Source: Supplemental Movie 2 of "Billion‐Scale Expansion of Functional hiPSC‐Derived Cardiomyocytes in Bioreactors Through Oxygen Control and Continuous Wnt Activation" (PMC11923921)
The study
The authors turn human induced pluripotent stem cells into cardiomyocytes (hiPSC-CM), then culture them with CHIR99021, a drug that activates Wnt signalling, either as a flat layer in static flasks or as suspended aggregates in stirred-tank bioreactors, and compare the cultures.

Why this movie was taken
It shows the flat-culture condition (2D_Static), the comparison for the bioreactor cultures. Cells differentiated for 11 days were dissociated, seeded on a Matrigel-coated surface at 25,200 cells per square cm, and kept 11 more days in RPMI/B27 medium with 2 µM CHIR99021, at 37 °C in 5% CO2 and 95% air. The view is a single greyscale transmitted-light panel, apparently phase contrast, with no fluorescent marker. The much darker first frame looks like a video fade-in. Scale bar 200 µm. Frame interval, real duration and which of the three cell lines was filmed are not stated. The identification follows the file caption; Movie 1, filmed before this culture step, also shows flat cultures.

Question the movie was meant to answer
What do the cells look like after this culture period, and what, if anything, changes over the recording?

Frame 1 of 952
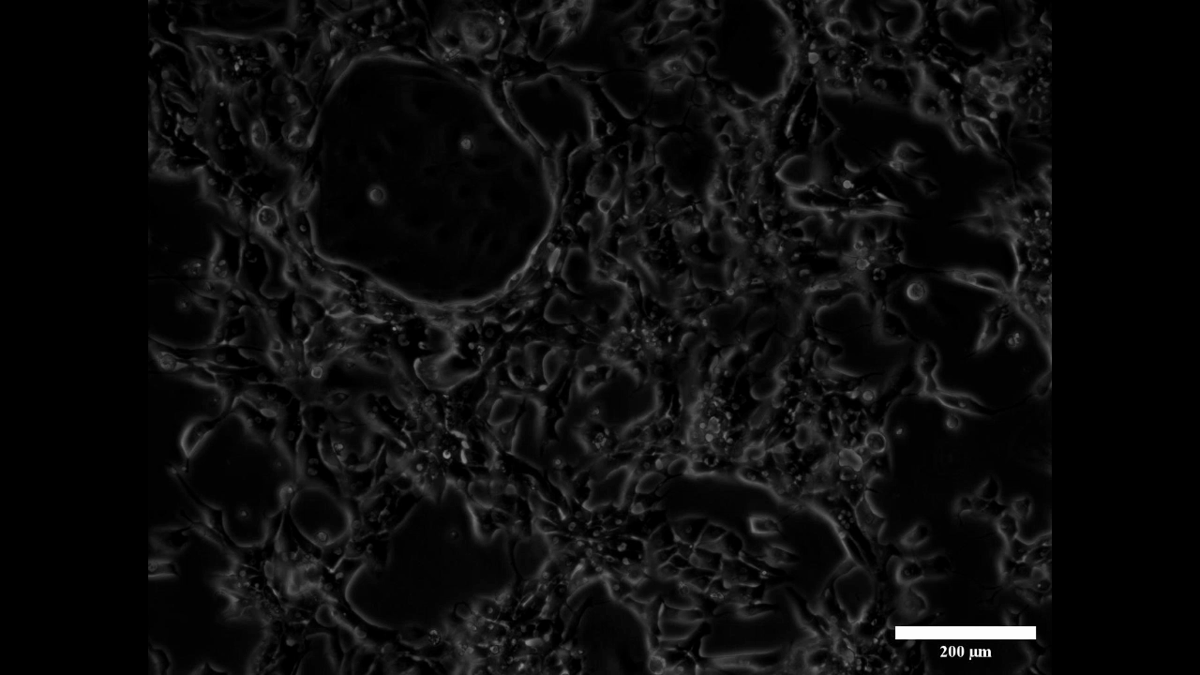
These heart muscle cells, derived from human pluripotent stem cells, have joined into a branching, incomplete sheet after 11 days on Matrigel. In such cells generally, CHIR99021 inhibits GSK3, so β-catenin escapes degradation and drives cell-cycle genes; this favours division while holding back maturation of the contractile machinery. Cardiomyocytes also normally beat on their own: membrane depolarisation lets calcium in, more calcium leaves the sarcoplasmic reticulum, sarcomeres shorten, and gap junctions pass the excitation to neighbours. The recording can therefore test whether this flat, Wnt-activated culture still contracts, and whether distant patches contract together, but it cannot show division rate or cell identity without a marker.

At this moment the cells form crowded strands and clusters around open spaces, the largest roughly 350 µm across. Its smooth, curved border suggests that the surrounding cells pull on one another under tension, though patchy attachment or cell loss could also have left the gap, and very thin cells could lie within it. Spread and elongated cells are mixed with small, rounded, refractile bodies, probably loosely attached or dying cells and debris, although some could be dividing. The darkness is a video fade-in, and one frame cannot show beating.

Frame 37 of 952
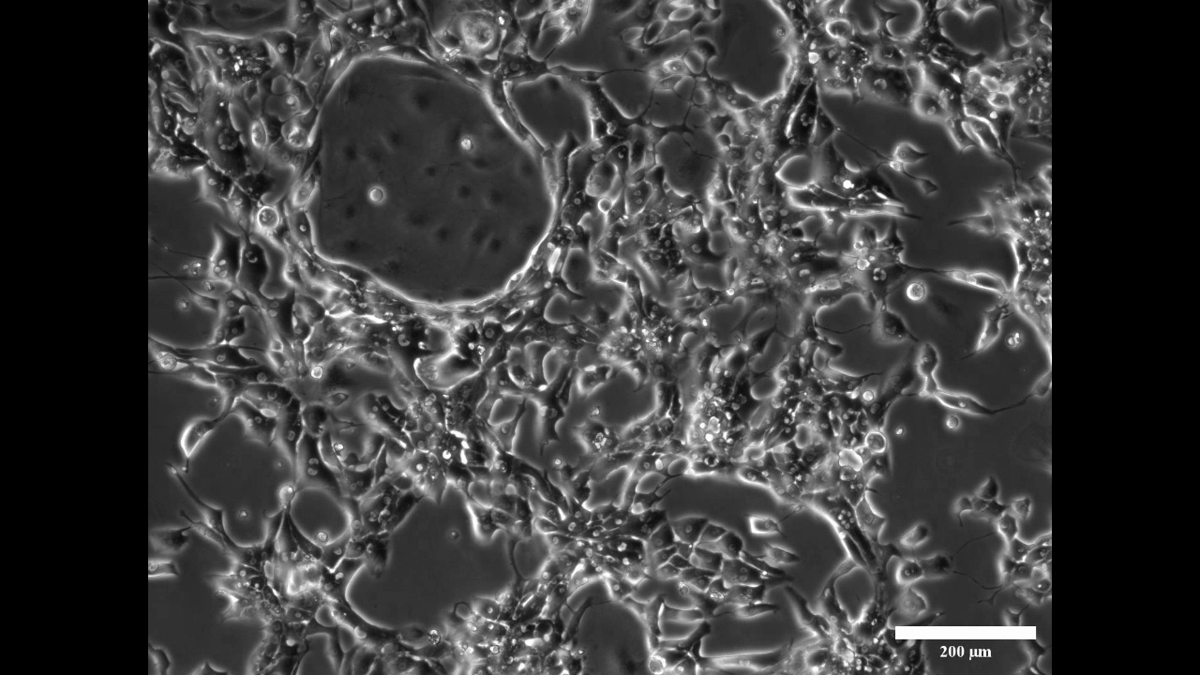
The culture begins to contract at the very end of this interval. In the frames just before, the cells lie still; then, within a step or two of the camera, cells across the whole field shift by up to about 1.5 µm. The directions differ from place to place, and the two rounded bodies inside the large space hardly move, so cells are shortening rather than the dish shifting. The probable trigger is a spontaneous pacemaker depolarisation, followed by calcium release and sarcomere shortening. One upstroke can't yet show a rhythm, and the rising brightness makes the earliest frames hard to judge.

The brighter view shows how the cells are connected. Many spread out as angular bodies, and some send thin, dark processes across the gaps, a few reaching other cells. These are probably protrusions or retraction fibres, left as cells pulled apart while still adhering. Such strands could carry tension, but whether they carry electrical current through gap junctions is unknown. The large space contains diffuse dark patches, which leaves open the earlier suggestion of very flat cells inside it; out-of-focus material or surface residue would look similar.

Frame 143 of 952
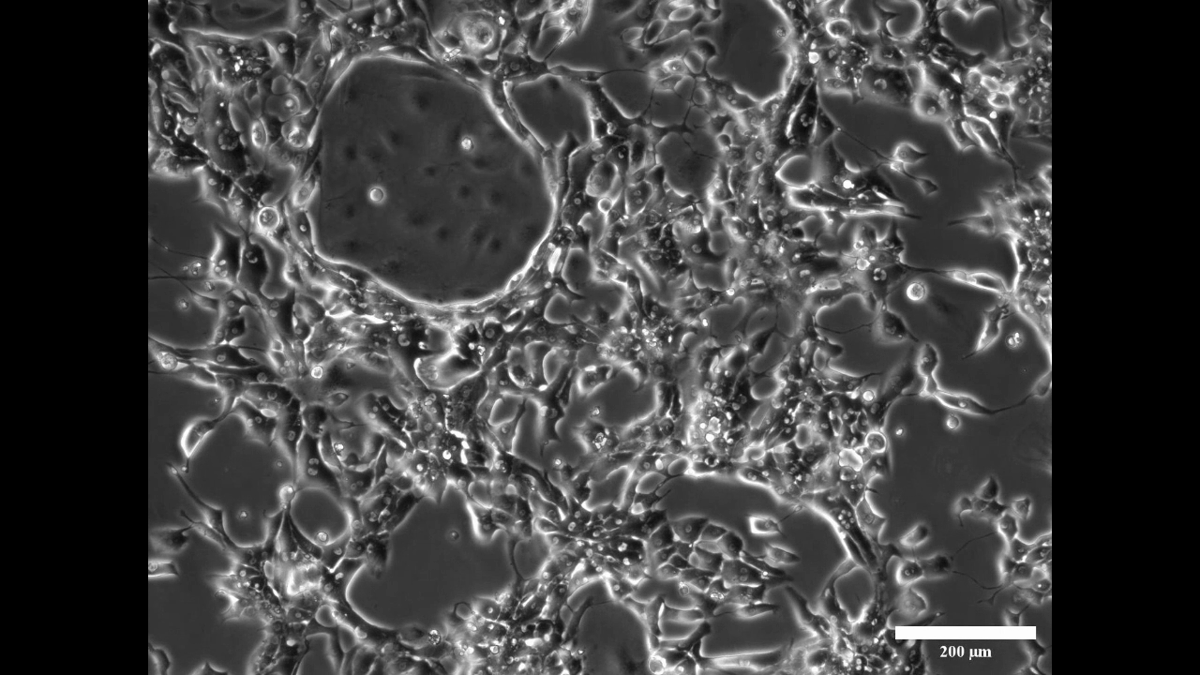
The culture beats rhythmically, and it does so as one network. The contraction already under way at frame 37 completes, two more follow about 37 frames apart, and by frame 143 the cells have relaxed again. At an ordinary 25–30 frames per second that would be 40–50 beats per minute; isolated cells of this kind beat at about 12–66 per minute in other work (PMC3984432). The likely sequence is pacemaker depolarisation, calcium entry and release, then sarcomere shortening.

The movements are small, about 1 µm or less in most places, which is why single frames look frozen. The side of the large space nearest the centre of the culture moves most, about 1.5 µm inward with each beat. The star-shaped hub moves only about 0.3–0.4 µm, perhaps because strands pulling from several sides balance there. Distant patches contract within about one camera step of one another. Gap-junction coupling is the likely reason, because independent pacemakers would drift apart.

Beside the small round opening, one cell body seems to contain two round nuclei. It may be binucleate, from division without cytokinesis, but overlapping cells would look the same.

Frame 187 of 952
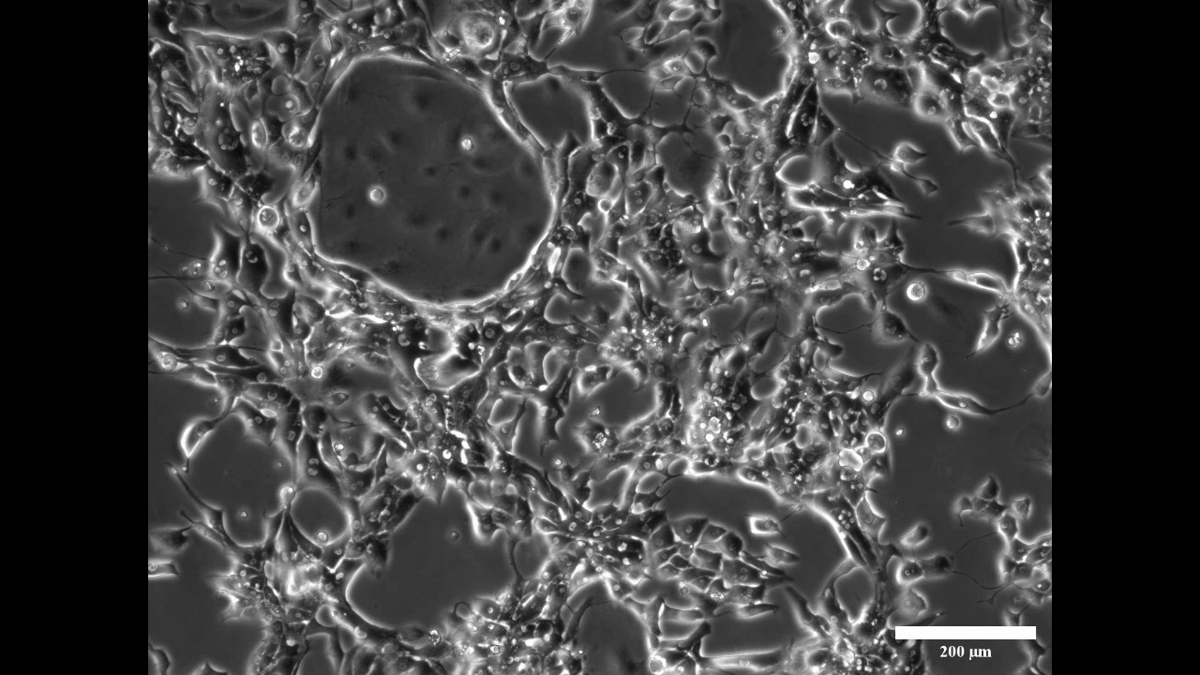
The culture contracts at about frame 147, relaxes, and is contracting again at frame 187. In the crowded strands between the large space and the star-shaped hub, cells pull by roughly 1 µm and then return, so this is a beat shared by the network rather than a twitch of a few cells.

The shape of the beat is that of a heart-cell contraction: a rise within one or two camera steps, then a slower return over some 20 frames. In cardiomyocytes generally, calcium release switches on many cross-bridges nearly at once, whereas relaxation must wait for calcium to be pumped back into the sarcoplasmic reticulum and out of the cell. Focus drift or a shifting dish would not give this fast-on, slow-off course with different directions in neighbouring patches. The cells come back to the same places each time, so adhesion to Matrigel and elastic recoil restore the network, with no clear spreading, detachment or division.

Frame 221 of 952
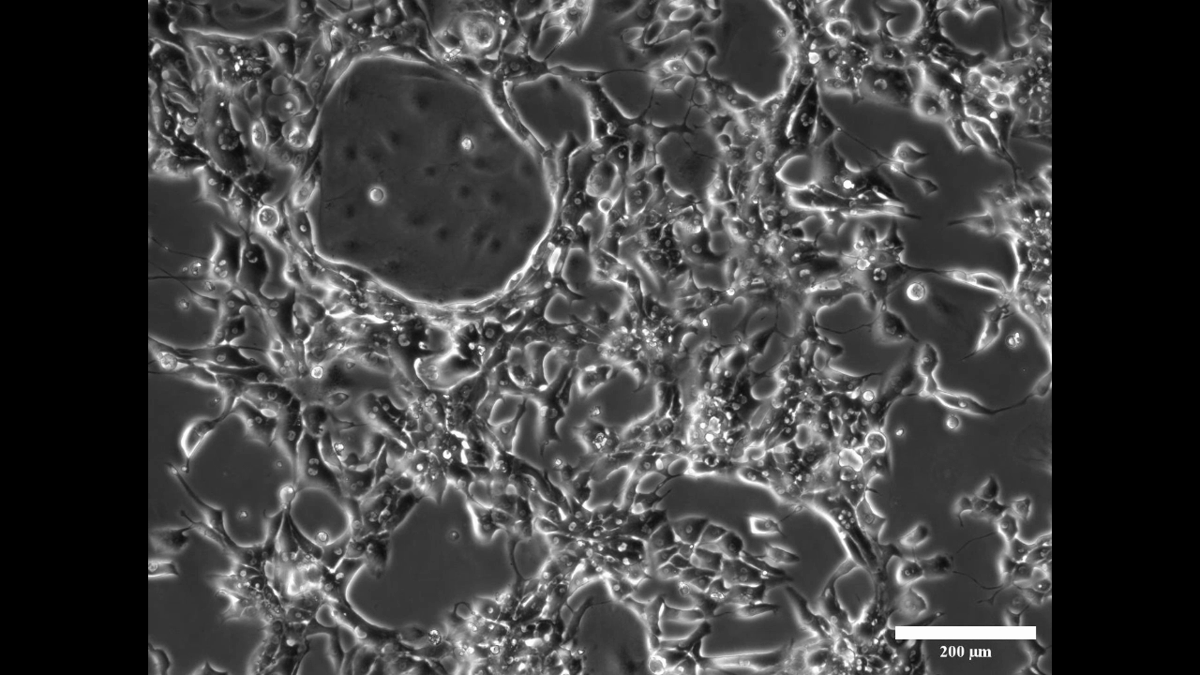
The culture relaxes from the previous beat and contracts again at frame 221. The cells near the star-shaped hub and the rim of the large space move together in this beat, with the rim shifting about 1.5 µm inward. Because the rim cells line an open space, little tissue opposes them on that side, which probably explains why they travel furthest.

The two rounded bodies inside the large space stay where they were while the rim beside them moves. They are probably stuck to the Matrigel or to a very thin layer that isn't pulled by the surrounding cells. The dark patches hold their positions too, which makes drifting material unlikely but still doesn't distinguish flat cells from surface residue; if they are cells, they are neither contracting visibly nor firmly tied to the beating rim. Cell spreading, division and gap closure normally take minutes to hours, so their absence here says little about how this Wnt-activated culture is growing.

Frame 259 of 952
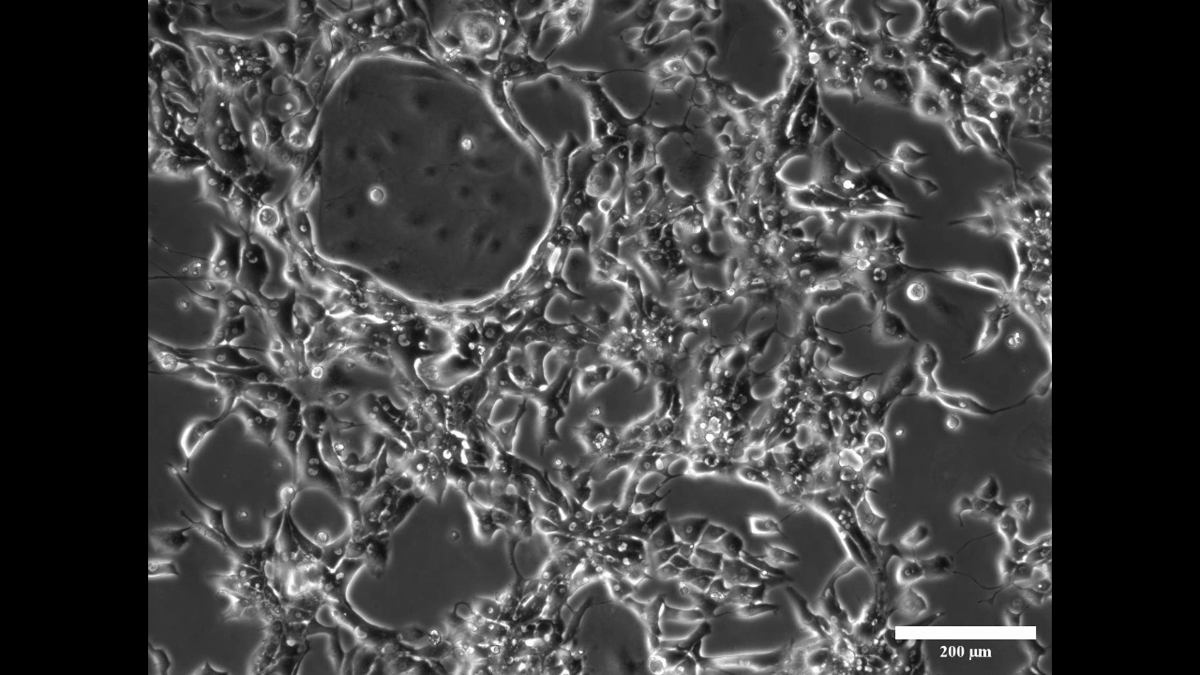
The culture completes one relaxation and contracts again by frame 259, keeping its spacing of about 37 frames. Each beat reaches both the strands around the large space and the tissue on the far side of the central opening.

The crowded mound of small refractile bodies beside the central opening moves with the cells beneath it, by about half a micrometre, and returns. The bodies are therefore attached to contracting tissue, or carried by it, rather than resting on the surface nearby. They could be rounded or dying cells and debris, or living cells piled up where the network has drawn together. The beat supports working cardiomyocytes in or next to this mound, because stromal cells don't shorten and relax this quickly by themselves, but it can't tell whether every cell there contracts. It also doesn't show whether any of them are cycling.

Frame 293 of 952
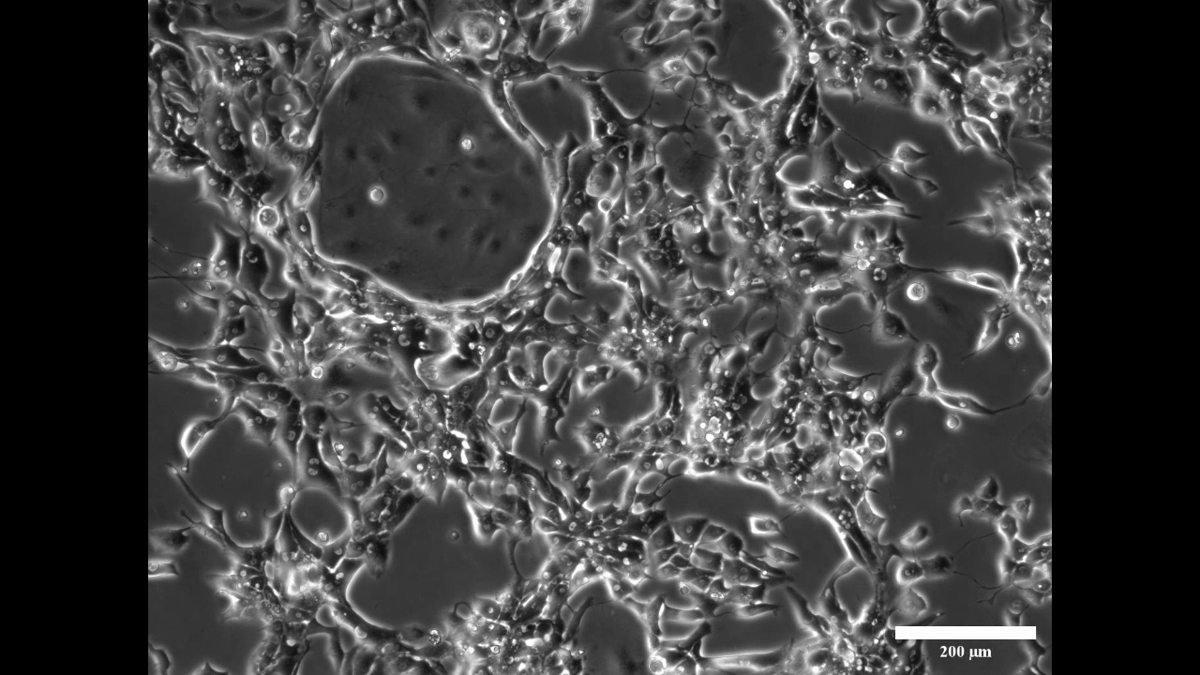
The culture relaxes and beats again at frame 293, and the group of angular cells beside the lower opening contracts with the rest. These cells touch along much of their borders and draw in toward a common centre, the outer ones by up to about 0.9 µm, before returning. Such convergence marks them as probable force producers, since a group dragged by its neighbours would mostly move in one direction.

The crowded central strands contract within the same camera step or two. Broad cell contacts of this kind would favour gap junctions, and the shared timing fits current passing through them, although neither connexins nor voltage is visible. In other work, pluripotent stem-cell-derived cardiomyocytes kept with CHIR99021 stayed functional while their sarcomeres developed less (PMC11784517). The small movements here are compatible with that, but firm adhesion to a stiff surface would also limit shortening.

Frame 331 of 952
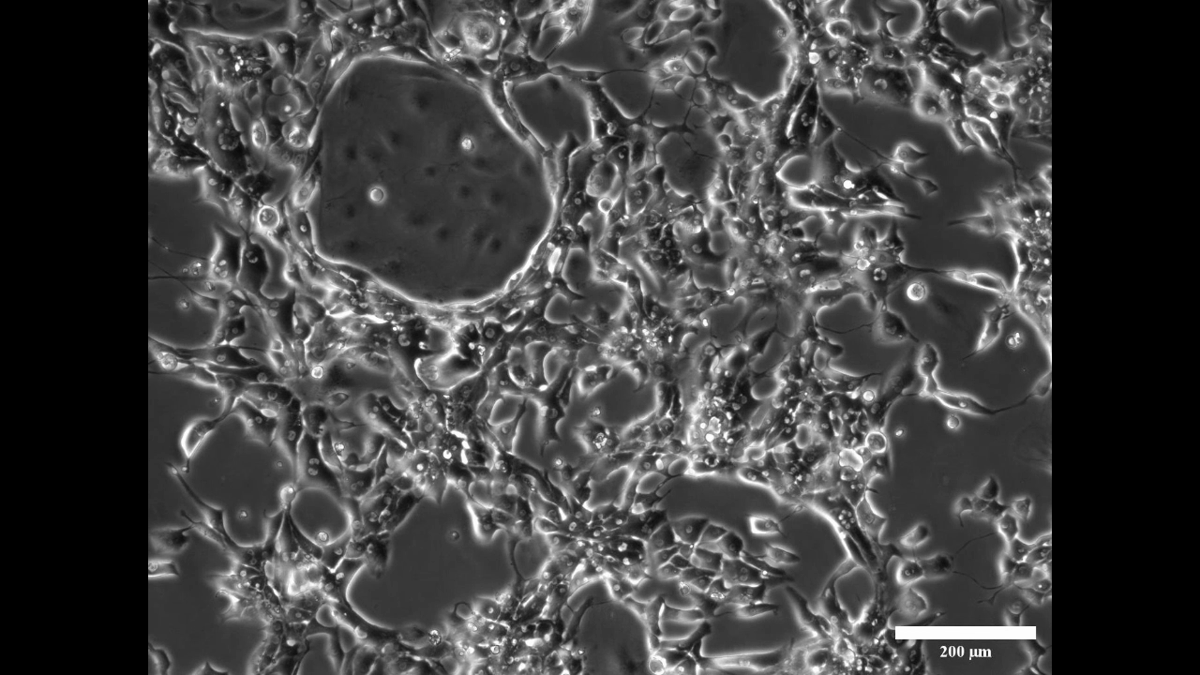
The culture contracts once more by frame 331 and the rim of the large space makes a strong inward excursion, about 1.7 µm. The strands that run from it toward the star-shaped hub are pulled at the same time, so force passes along the network.

The sparse edge behaves differently. The long process from the elongated cell beside the broad open area shifts by about 0.2 µm at most, and the fine curved threads near the small isolated cell group keep their course, as does the group itself. Cells with few contacts there may not be excited, may have few sarcomeres, or may not be cardiomyocytes. Another possibility is that they contract but are held by Matrigel along their length. The contrast with the crowded tissue suggests that visible beating depends on dense, connected cell groups, though this view can't separate the electrical from the mechanical reason.

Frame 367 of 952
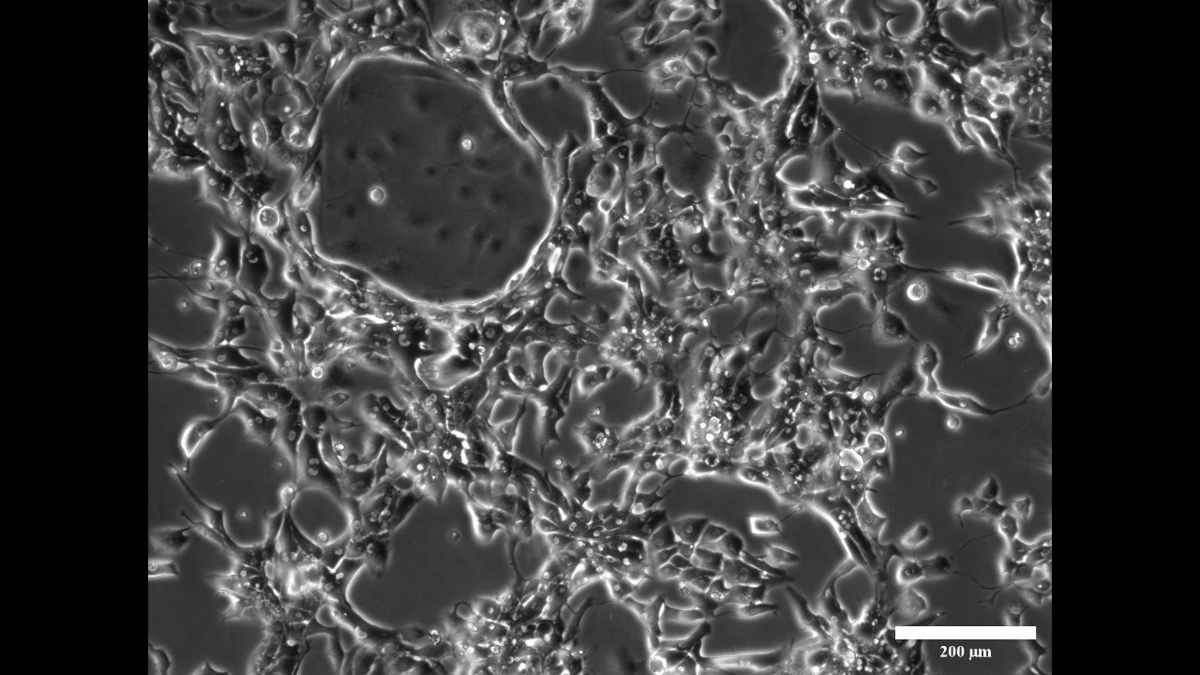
The culture relaxes and contracts again at frame 367, so the beat has now recurred about ten times at 34–40 frames. That spread is no larger than expected when the camera image changes only every four frames or so, which means the underlying pacemaker could be steadier than it looks.

The tissue also holds a constant tension between beats. Elongated cells lie along the rim of the large space, following its curve, and the relaxed rim returns to the same smooth line each time. In other cell sheets, non-muscle myosin pulling on actin bundles keeps such borders taut without calcium pulses. A similar mechanism is probable here, working in cardiomyocytes or in contaminating stromal cells. On top of it comes the brief sarcomere-driven pull, which moves the part of the rim facing the crowded tissue far more than the opposite side. Contracting cells are therefore probably concentrated along that part.

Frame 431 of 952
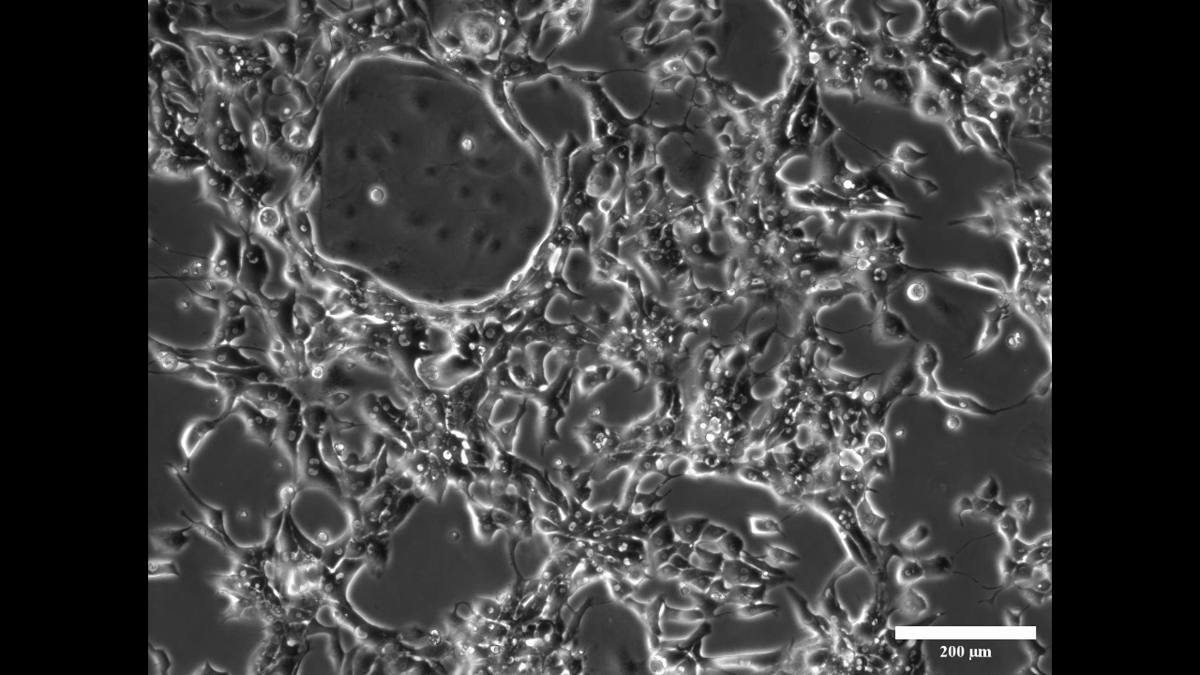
The culture beats once in this interval, at about frame 405, and is relaxed again by frame 431. The cells around the central opening and in the strands toward the star-shaped hub shift and return together with the rest of the network.

The knobbly refractile clump on the lower rim of the central opening is carried along by about 0.4 µm and comes back without changing its outline. It is therefore attached to beating tissue. In dying cells generally, actomyosin pressure pushes out membrane blebs that change over seconds to minutes, so this clump is probably not blebbing vigorously now. It could be an already dead cell, settled debris or a quiet rounded cell riding on its neighbours. Over so short a time, it says little about survival elsewhere, but the surrounding cells that move it must be alive and excitable, or attached to cells that are.

